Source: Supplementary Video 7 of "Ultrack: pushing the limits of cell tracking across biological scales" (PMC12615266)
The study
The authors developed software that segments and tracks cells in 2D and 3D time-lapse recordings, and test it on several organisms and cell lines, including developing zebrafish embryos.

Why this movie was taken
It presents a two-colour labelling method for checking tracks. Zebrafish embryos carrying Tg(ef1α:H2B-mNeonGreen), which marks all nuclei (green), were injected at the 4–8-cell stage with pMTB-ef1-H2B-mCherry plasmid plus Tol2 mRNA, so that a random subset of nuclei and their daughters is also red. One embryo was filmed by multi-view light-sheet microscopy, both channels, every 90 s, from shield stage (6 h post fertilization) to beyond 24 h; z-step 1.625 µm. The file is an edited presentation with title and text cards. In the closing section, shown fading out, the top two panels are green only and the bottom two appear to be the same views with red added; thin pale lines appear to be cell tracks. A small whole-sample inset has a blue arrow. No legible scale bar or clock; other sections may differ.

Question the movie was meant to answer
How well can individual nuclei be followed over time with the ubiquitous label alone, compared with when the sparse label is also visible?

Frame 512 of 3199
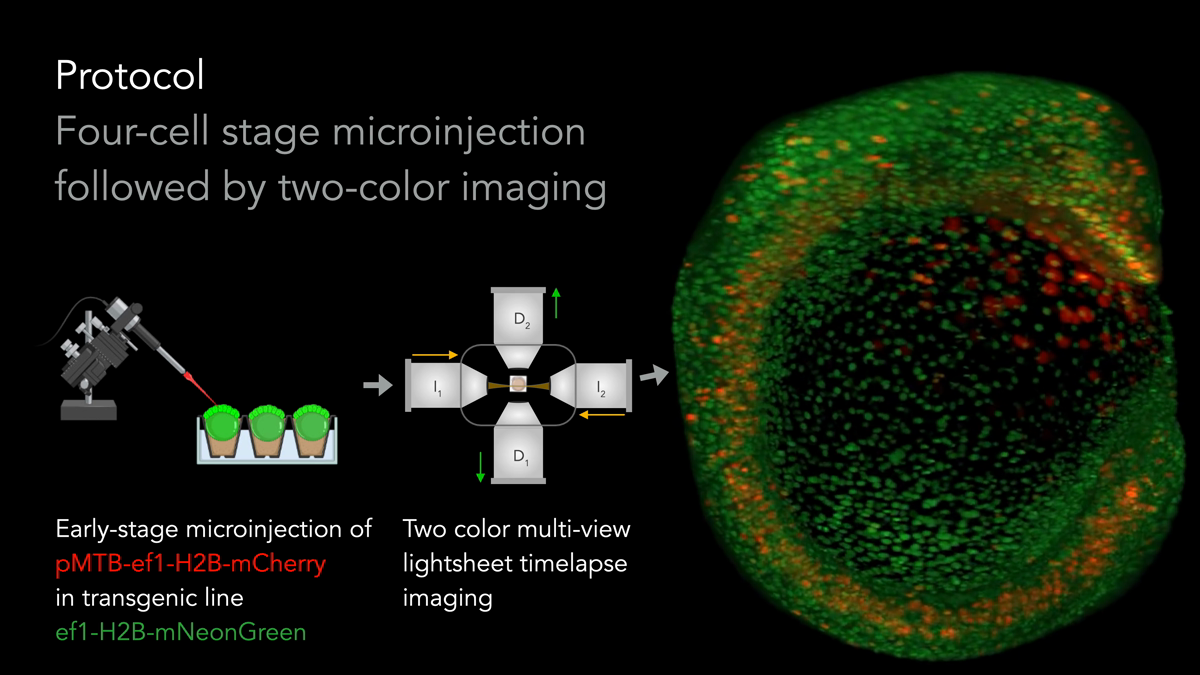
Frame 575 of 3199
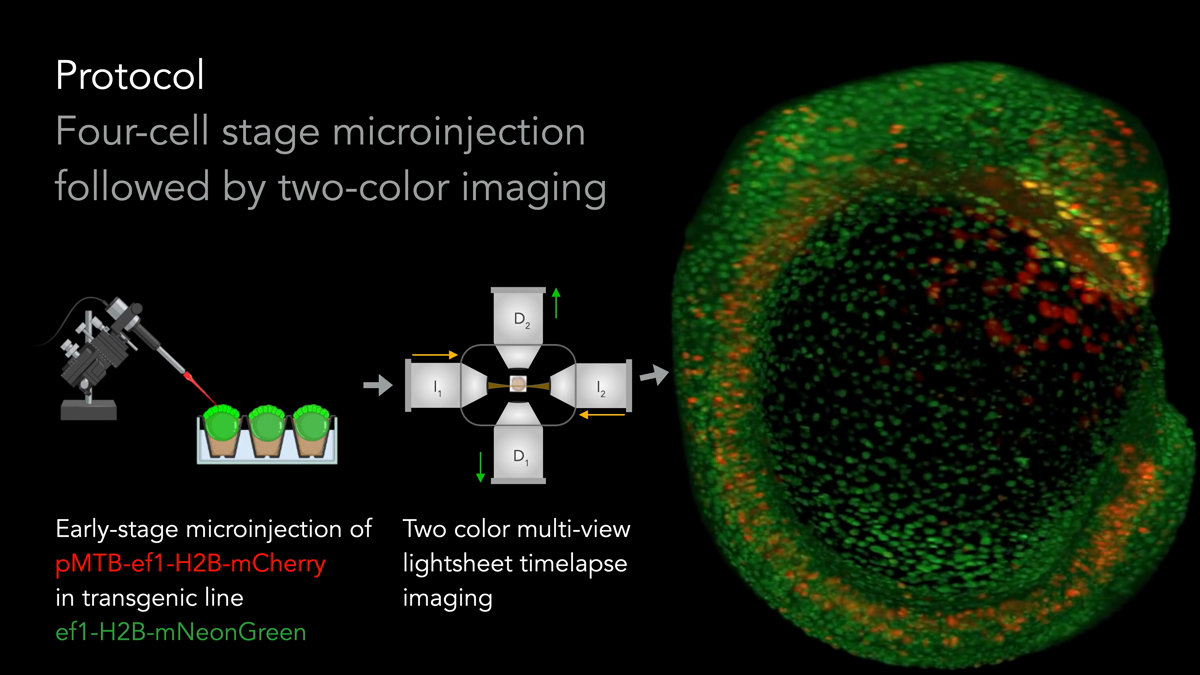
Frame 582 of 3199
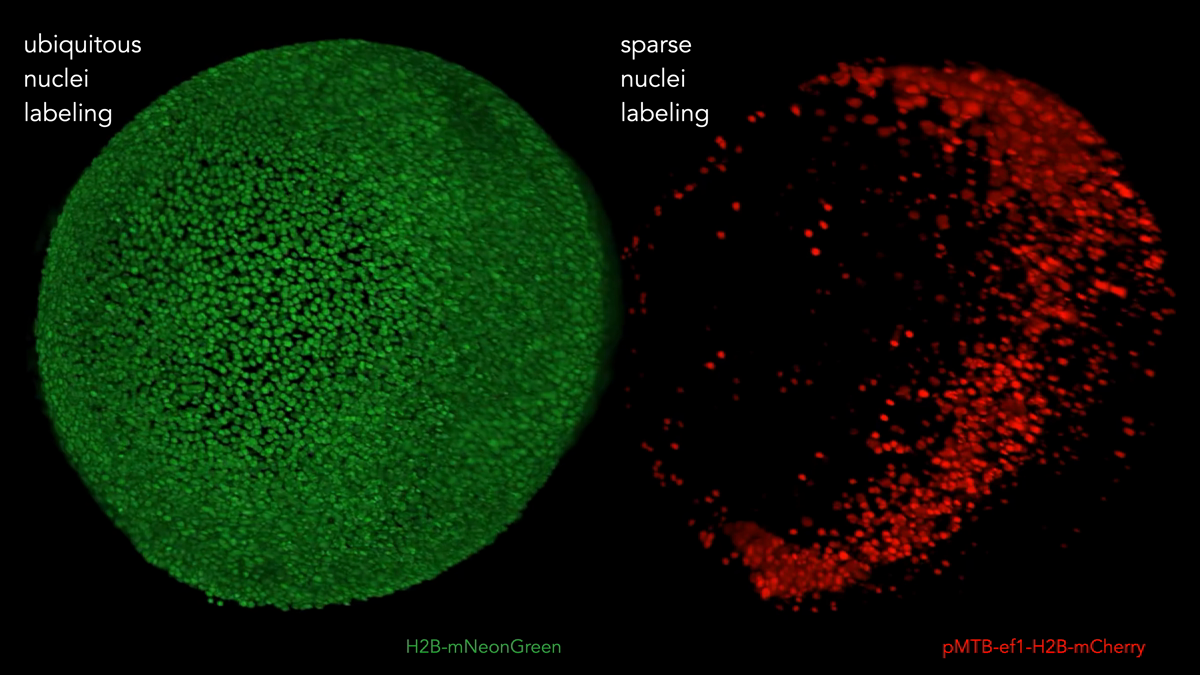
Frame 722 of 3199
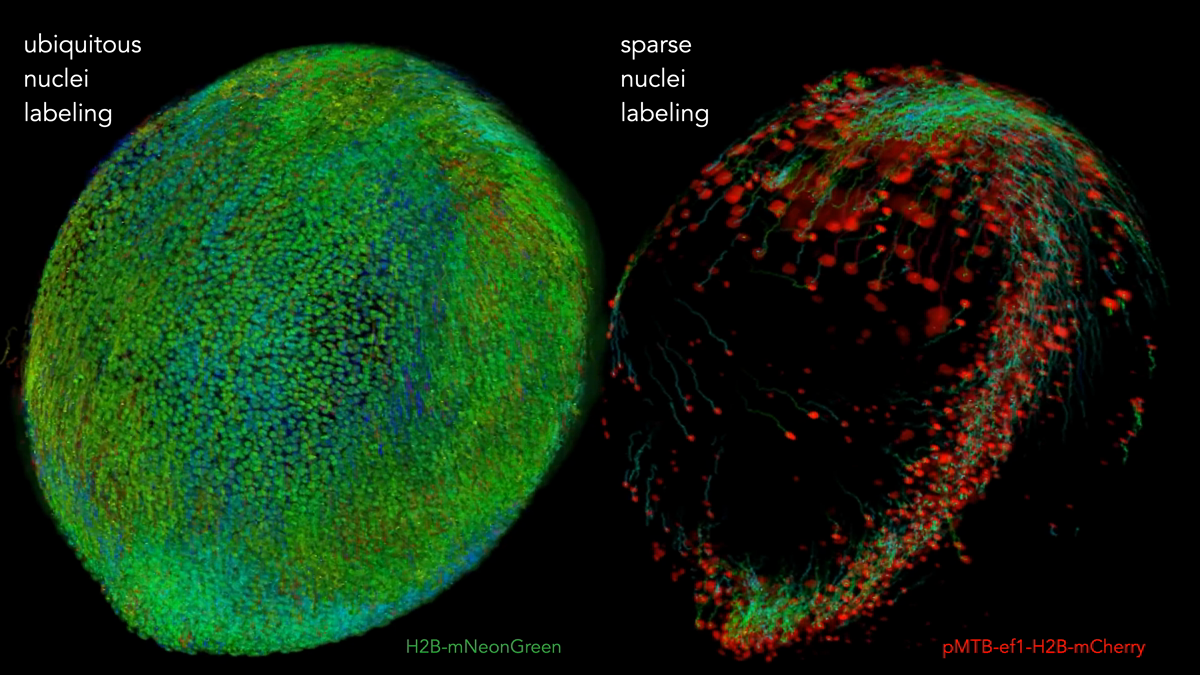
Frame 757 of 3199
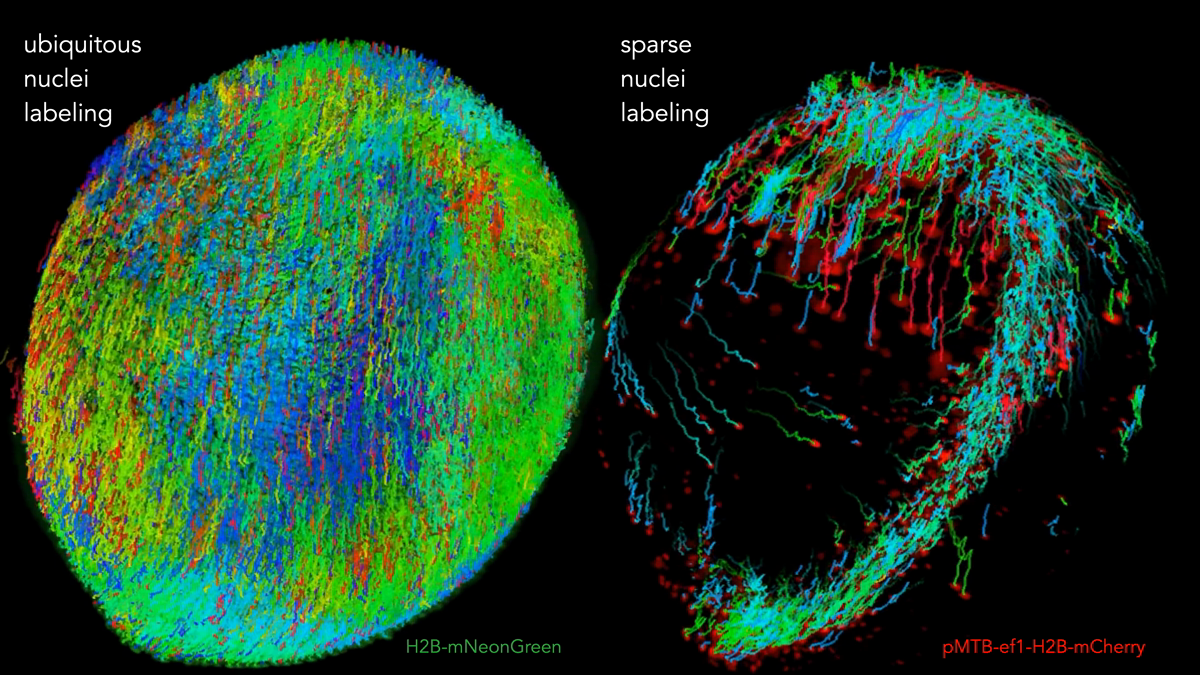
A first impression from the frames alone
Yolk-surface nuclei keep streaming from the head while the flank turns toward the axis. Frames: at 757 most mNeonGreen tracks run parallel. By 818 the flank tracks swing crosswise toward the axis, whereas large mCherry nuclei still have straight trails leading back to the head margin. The two populations therefore no longer share one direction. Inference: a deeper layer, possibly the yolk syncytium, may be uncoupled from the converging cells above it, or these may be anterior cells migrating actively. The areas compared do not fully overlap, and projection may hide depth.

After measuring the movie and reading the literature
Large yolk-side nuclei slide against the cells above
In one zebrafish embryo, large labelled nuclei spread from under the head over the yolk while the cell layer seen at the same place moved in a different direction, toward the back; the large nuclei then almost stopped, and whether they belong to the yolk or to migrating head cells is not settled.

What could not be tested comes first: the file is a projection of one embryo without yolk-layer, hatching-gland or membrane marker, so depth, cell type and cause are inferred.

The first reader saw that large mCherry nuclei over the yolk and mNeonGreen tracks on the flank no longer shared a direction. The core holds, but earlier than stated and not from the trails offered as evidence.

Before tracks are drawn (frames 589 to about 700) each red nucleus was compared with green motion at its own position. Of 303 large-nucleus steps, 256 were more than 60 degrees from green; medians were about (-4,+5) px away from the head against (+2,0) toward the axis, 108-140 degrees. Of 1444 small-nucleus steps in the same zone only 356 exceeded 60 degrees, with median relative velocity zero. That control argues against drift, misregistration and a merely regional difference. Steps recur on the same nuclei (11-39 large detections per frame). A second view of the embryo repeats the opposition in red-only nuclei, on few cells (n=3-14). However, nuclei with both colours there also depart from green at 181-205, so colour does not mark a layer.

The stream does not last to 909. Motion falls by 769 and is near zero from 793 on (n=34-48 per step); small nuclei below keep moving. Axis and tail nuclei are also slow then, so arrest is not unique to this group. Trails are history: they shrink to stubs by 883, red trails turn too, and common jumps occur around 709-733.

Yolk syncytial nuclei are the best reading, about 55%, from size (17-18 px against 11) and position blurred under green nuclei over bare yolk. My earlier argument from missing green does not stand: after subtracting background, red-only and mixed nuclei have similar green contrast, and late sizes in the merged view nearly overlap. Migrating prechordal or polster cells remain at about 33% (background in PMC4339552).

The source paper uses this movie only for tracking validation; Fig. 4, searched text and the Peer Review File do not report it; the Reporting Summary was not opened. Nearest opened work is rbp4 expression in the anterior ventro-lateral yolk layer from 12 hpf (PMC2198918), which cites D'Amico and Cooper 2001; that paper could not be opened and may contain this movement. What is left as possibly new is the same-position opposition and later slowing. A decisive check is to rerun the comparison on the 3D tracks by depth, with yolk-layer and hatching-gland markers.

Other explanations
1. Polster / prechordal mesendoderm (future hatching gland), or other migrating anterior mesendoderm: about 33%. For: right place and time; prechordal plate moves anteriorly and gives hatching gland (PMC4339552); nuclei with green at 181-205 move the same way. Against: size at 649-697, with the caveats above.
2. Endodermal or other deep cells on the yolk: about 7%. Dorsal endoderm wanders on the yolk syncytial layer in gastrulation (PMC4339552). Against: coherent direction and size.
3. Regional difference only: not supported; comparison is at the same position and small red nuclei in the same zone follow green. Not rejected in 3D.
4. Whole-embryo motion or misregistration: cannot give the relative motion (3-px offset, small-nucleus control); common jumps do occur and may shape the parallel trails at 739-757.
5. Trail memory: accepted for the apparent streaming after about 800.
6. Tol2-remobilised green-negative cells: unlikely by the authors' own estimate, below 1%; not measured here.

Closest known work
PMC2198918 (opened at matching passages) is the nearest opened: rbp4 RNA in the yolk syncytial layer on the yolk anterior to the head from 12 hpf, ventro-lateral, expanding posteriorly by 16 hpf. Same region and roughly the same stage; gene expression only, no nuclear movement. It cites D'Amico & Cooper 2001, 'Morphogenetic domains in the yolk syncytial layer of axiating zebrafish embryos', not openable here; it may already describe this movement.
PMC4339552 (opened at passages): anterior prechordal migration and endoderm wandering on the yolk layer in gastrulation; the known basis of the main rival.
PMC7058935 (opened at passages): yolk syncytial nuclear distribution and actin in epiboly; no later movement in the passages read.
PMC8481280 (opened by term search, no match; abstract read): surface velocity maps from mid-epiboly to early segmentation; abstract does not separate the yolk layer.
Left as new, if not in D'Amico & Cooper: the same-position comparison of direction between large anterior yolk-side nuclei and the cells above, and the later arrest.

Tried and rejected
Lack of green as evidence for yolk nuclei: withdrawn after comparing centre with ring. Red-only versus mixed as a layer control: fails at 181-205. Arrest as specific to the large nuclei: weakened, axis and tail are also near zero. Raw overlay correlation at 727-775 reads (0,0) because static overlay dominates. Trail orientation as velocity: rejected, history. Video 8 as replicate: uninformative.

